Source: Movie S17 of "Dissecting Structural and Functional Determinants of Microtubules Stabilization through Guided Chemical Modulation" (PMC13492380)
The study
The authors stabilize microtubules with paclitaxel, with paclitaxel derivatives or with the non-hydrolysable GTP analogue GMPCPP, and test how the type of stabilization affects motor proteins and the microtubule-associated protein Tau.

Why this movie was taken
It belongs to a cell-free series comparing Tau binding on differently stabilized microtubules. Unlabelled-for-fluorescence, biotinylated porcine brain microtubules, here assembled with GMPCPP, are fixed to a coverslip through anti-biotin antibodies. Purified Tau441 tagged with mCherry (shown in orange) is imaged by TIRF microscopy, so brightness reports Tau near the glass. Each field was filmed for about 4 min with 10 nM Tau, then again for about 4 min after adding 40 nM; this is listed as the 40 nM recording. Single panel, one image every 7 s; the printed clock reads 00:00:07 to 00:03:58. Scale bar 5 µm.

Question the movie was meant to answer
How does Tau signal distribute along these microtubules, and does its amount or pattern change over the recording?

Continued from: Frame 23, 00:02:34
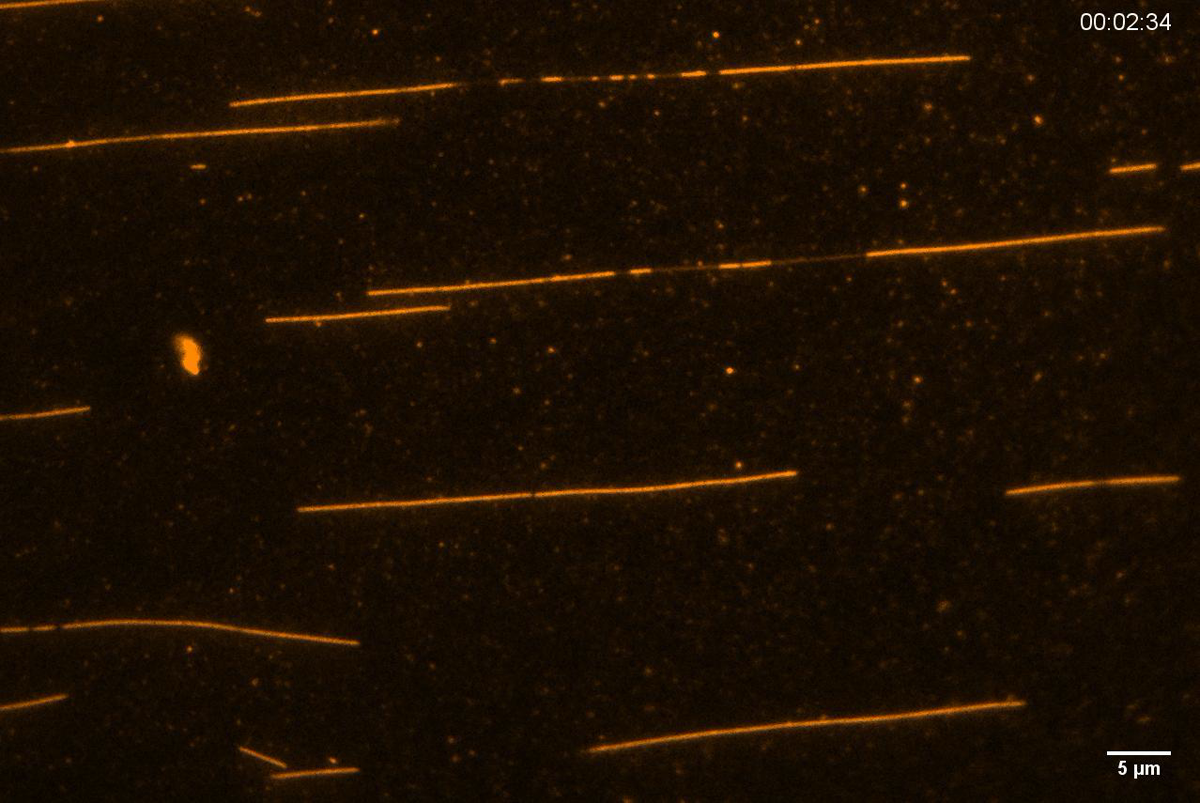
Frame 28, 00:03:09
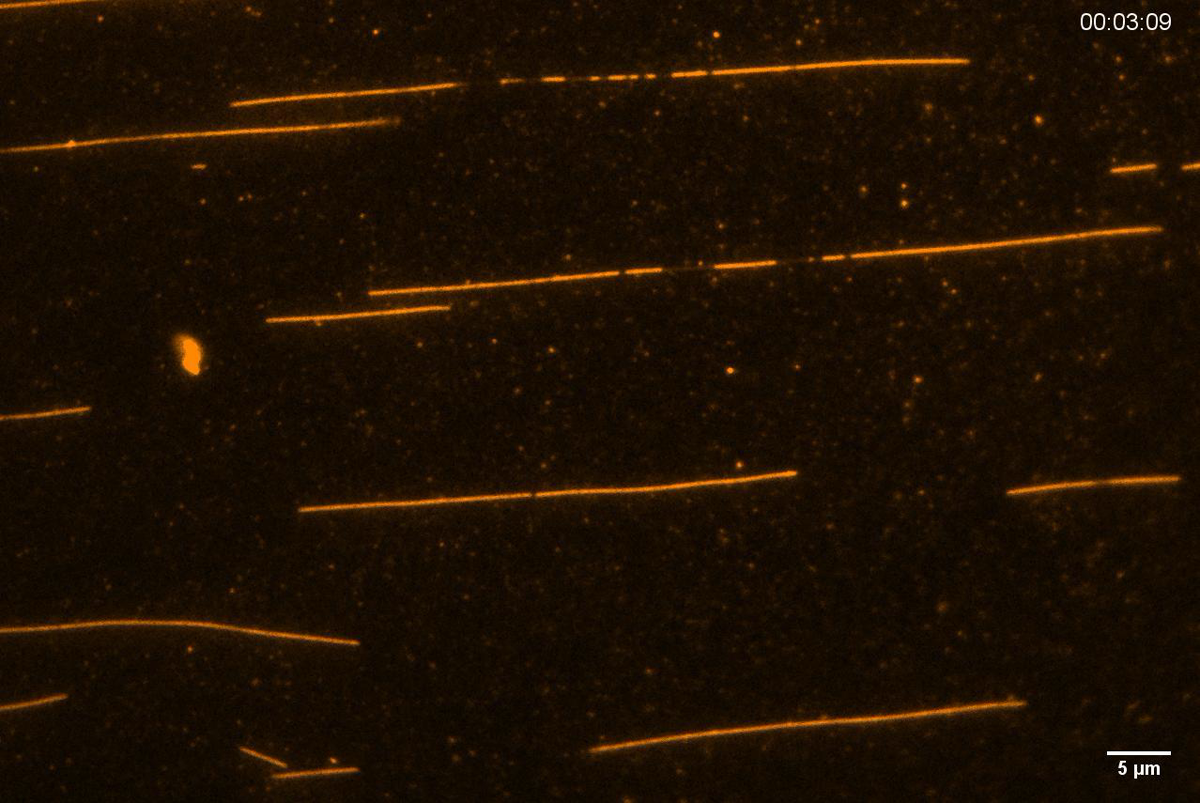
Tau now nucleates a fresh domain on a large bare stretch of the long central filament. It appears by 2:48, ahead of the advancing dense edge, and lengthens almost entirely toward the sparse midsection at about 45 nm/s; a second tiny nucleus appears ahead of it by 3:09. Nucleation there is therefore slow rather than absent. The dense edge behind it covers about 0.7 µm in the first 14 s, then slows as the gap narrows to a dark slit.

The faint Tau on the remaining bare lattice falls at the same time. Between the flanking domains of the central filament the sparse signal drops by about a third or more, while coated lattice stays at plateau, so bleaching or focus does not explain it. Coated lattice on both sides may compact and stretch the bare tubulin between, lowering its Tau affinity; cracks or missing lattice are alternatives. The middle filament's slit fits stretching or breakage best, because it has opened progressively within coated lattice.

The paired domain now extends roughly 0.4 µm at each edge, so its earlier stall was temporary and no fixed barrier is needed. Its bidirectional growth again argues against strict polarity control. The bent filament closes its last gaps by 3:02, and the top microtubule's domains partly merge. The top filament's far end blurs at 2:48 and settles about 0.3 µm to one side by 2:55, so it is probably loosely tethered.

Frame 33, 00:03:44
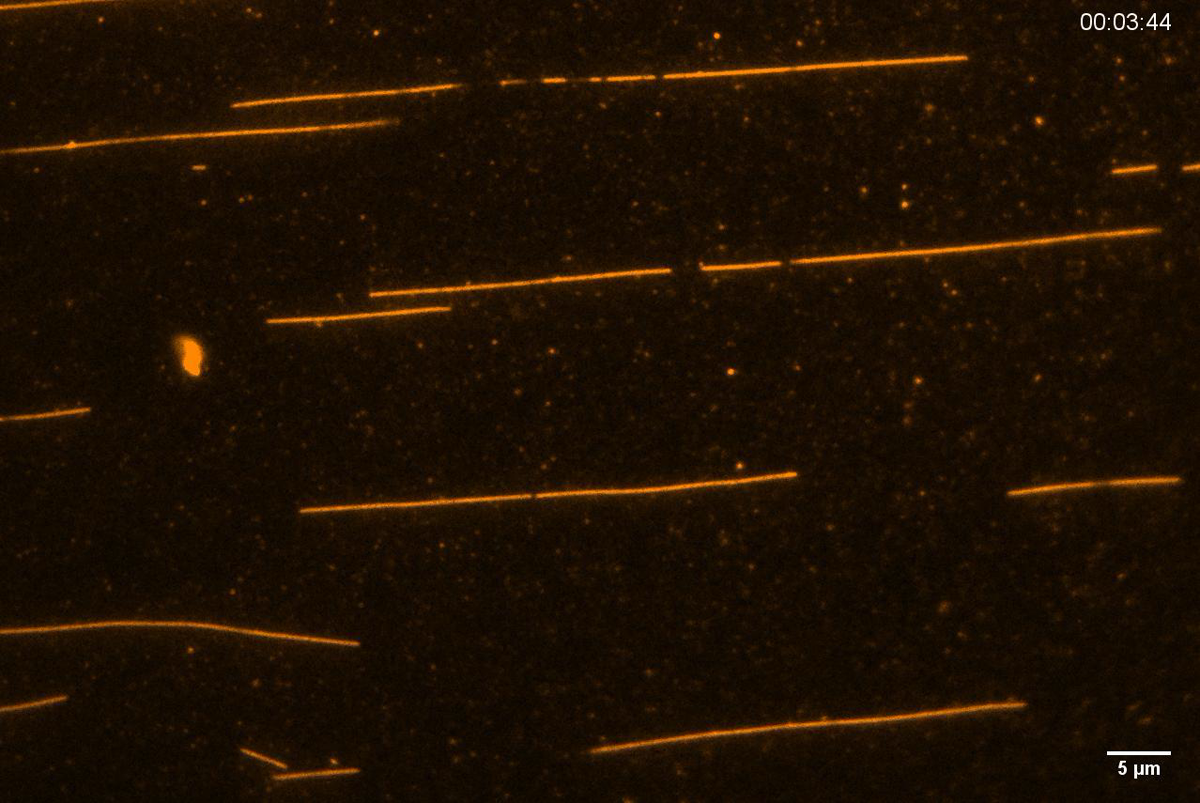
Tau keeps converting the remaining bare lattice by edge growth and fusion. On the long central filament two bare stretches remain, one on either side of the paired domain. The longer one shrinks from about 4.0 to 2.2 µm: the dense side advances roughly 0.7 µm, and the paired domain extends 1.1 µm to meet it, taking in a small Tau cluster on its way. On the other side, small clusters ahead of the dense stretch fuse with it by 3:37, leaving a narrow gap of just under 1 µm. Merging nuclei therefore move the boundary faster than edge growth alone.

The slit behind the newest domain closes by 3:37, so Tau can fill such slits slowly. The middle filament's slit instead keeps deepening within coated lattice, which favours coated segments pulling apart over a site that never bound Tau. The sparse Tau left in the longer bare stretch also falls to roughly half its 3:09 level, again suggesting that lattice between coated stretches binds Tau less well.

The top microtubule's short domains also merge. Its far end blurs at 3:30 and swings back to its earlier line, reversing the sideways shift seen at 2:55, so a loosely tethered, fluctuating end explains it better than compaction-generated tension. Its wider gap does not narrow, but it carried sparse Tau at 21 s and lost most of it as its flanks filled, so it is probably one filament rather than two. Fully coated microtubules remain at plateau, so free lattice, more than Tau supply, probably limits further gain.

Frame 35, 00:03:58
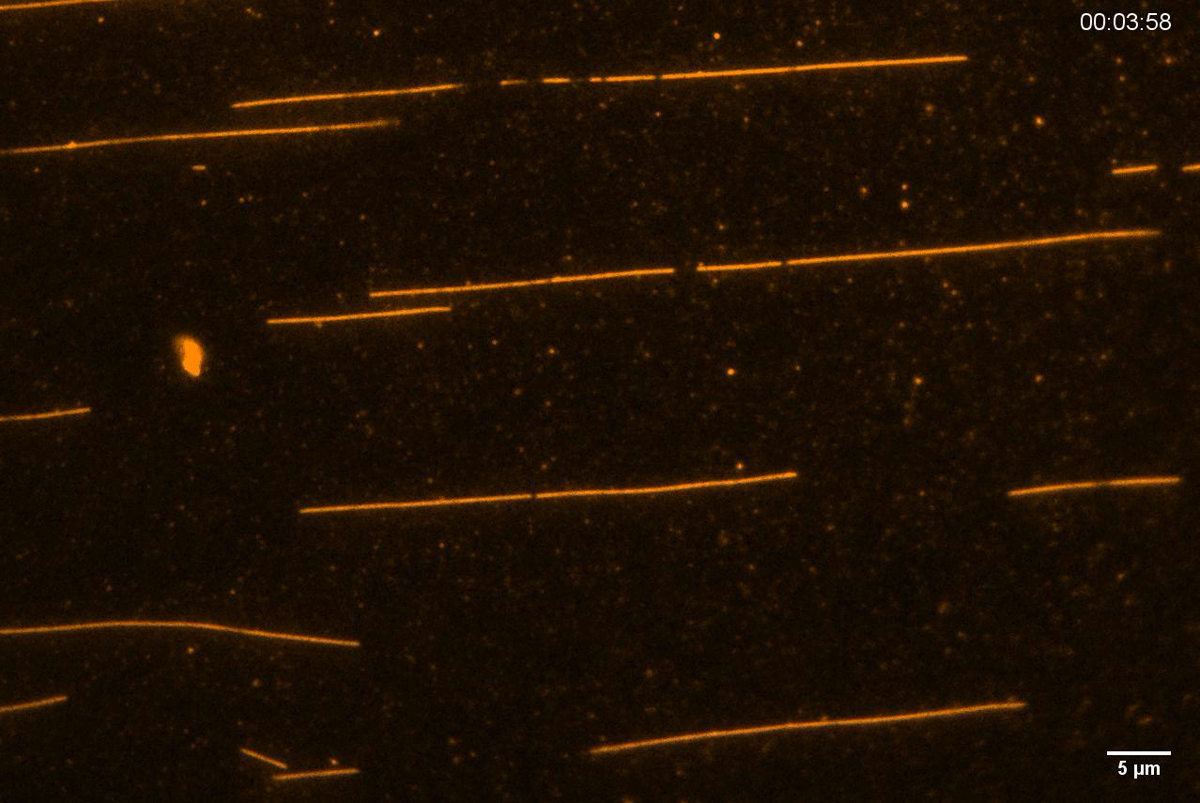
Tau assembly is ending with a few residual gaps still closing by edge growth. On the long central filament, the longer bare stretch narrows from about 2.2 to 1.7 µm as both flanking edges creep inward, and the narrow gap on the other side of the paired domain shrinks from about 0.8 to 0.4 µm, almost entirely from the dense side. The top microtubule's small domains also lengthen toward each other, while its wide gap stays put. The middle filament's slit is now at its deepest, with about a third of the signal of its flanks, in lattice that was evenly coated at 42 s; stretching or breakage between compacted segments is likelier than an original defect.

The far end of the long central filament shifts sideways by roughly 0.2 µm by 3:51 and dims without clearly shortening, so an anchor release is likelier than further compaction.

Over four minutes, Tau went from sparse, patchy binding to about 95% dense coverage of the measured lattice through nucleation, edge growth and fusion. Plateau brightness differs between filaments, partly from uneven focus, so equal Tau density is not shown. This behaviour matches a reversibly expanded paclitaxel lattice in other work and not GMPCPP, on which envelopes hardly form [PMC13619133].

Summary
Tau441 binds from solution along the microtubule lattice, then assembles cooperatively into dense domains that nucleate, extend at their edges and fuse. At 7 s, decoration is sparse and patchy. By 14–21 s, Tau rises on every filament, with improving focus contributing to the gain. At 35 s, sharply bounded domains stand out from dimly coated lattice and cover under half of it. From 56 s to 1:24 they lengthen and merge, coverage rises from about 65 to 78%, and several filaments become almost fully coated. Isolated edges advanced at roughly 30–45 nm/s, reaching 60 nm/s where mergers were included, while others stalled temporarily. Between 1:59 and 3:09, the upper-left, lowest and bent filaments finish filling, and new domains nucleate on the bare lattice of the long central filament. By 3:58, about 95% is coated. Coated stretches brighten little after 1:24, so added Tau mainly extends coverage, probably limited by free lattice. Several filaments shorten slightly, which suggests, without proving, that Tau compacts tubulin spacing as envelopes do on other lattices.

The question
The movie answers the descriptive question clearly: both amount and pattern change. Tau goes from sparse patches (7 s), through dense domains separated by weakly coated lattice (35 s and 1:24), to nearly continuous coverage (3:09 and 3:58). Uniform equilibrium binding does not describe this sequence. Spots on the glass change little after 35 s, so focus or a general Tau increase cannot explain the later pattern.

It cannot show what GMPCPP does, because the label is doubtful. The recording filed next, listed as 10 nM on paclitaxel microtubules, shows this same field, starts with exactly the coating seen here at 3:58 and then brightens. This is therefore almost certainly the 10 nM step of a pair. The next pair in file order has the same offset, and the last file of the series shows cells rather than Tau on microtubules, so the listing appears shifted by one and the stabilizer is probably paclitaxel. Brightness is uncalibrated and microtubules are unlabelled, so Tau occupancy per tubulin is unknown.

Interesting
First, the top and middle filaments shorten by about 1.5–2% between 35 s and 3:58, the middle one from both ends, and the long central one similarly from one end only. Tau-driven compaction is likely for the gradual part, but the sudden tip jumps at 1:45 and the swinging top end are better explained by released or loose anchors (moderate confidence). Labelled tubulin with fiducial marks, or cryo-EM lattice spacing, would test it.

Second, bare lattice loses Tau as its neighbours fill. The middle filament's slit opens in a stretch evenly coated at 42 s, falling to about a third of its flanks by 3:58, and it remains open in the later recording of this field. Sparse Tau in the central filament's longer bare stretch falls to under half its peak while coated lattice holds steady. Compaction between anchors may stretch or break the intervening lattice (moderate confidence). Fewer anchors, or label-free imaging of the gaps, would distinguish stretching, breakage and Tau loss.

Third, envelope growth and the long central signal, over 60 µm, are both unusual for GMPCPP. Tau hardly forms envelopes on irreversibly expanded GMPCPP lattices but does so readily on paclitaxel lattices, which it can compact [PMC13619133]. That agrees with the file-order evidence for 10 nM Tau on paclitaxel microtubules (high confidence for the dose, moderate for the drug). Sample records, or verified GMPCPP and paclitaxel microtubules side by side, would settle it.

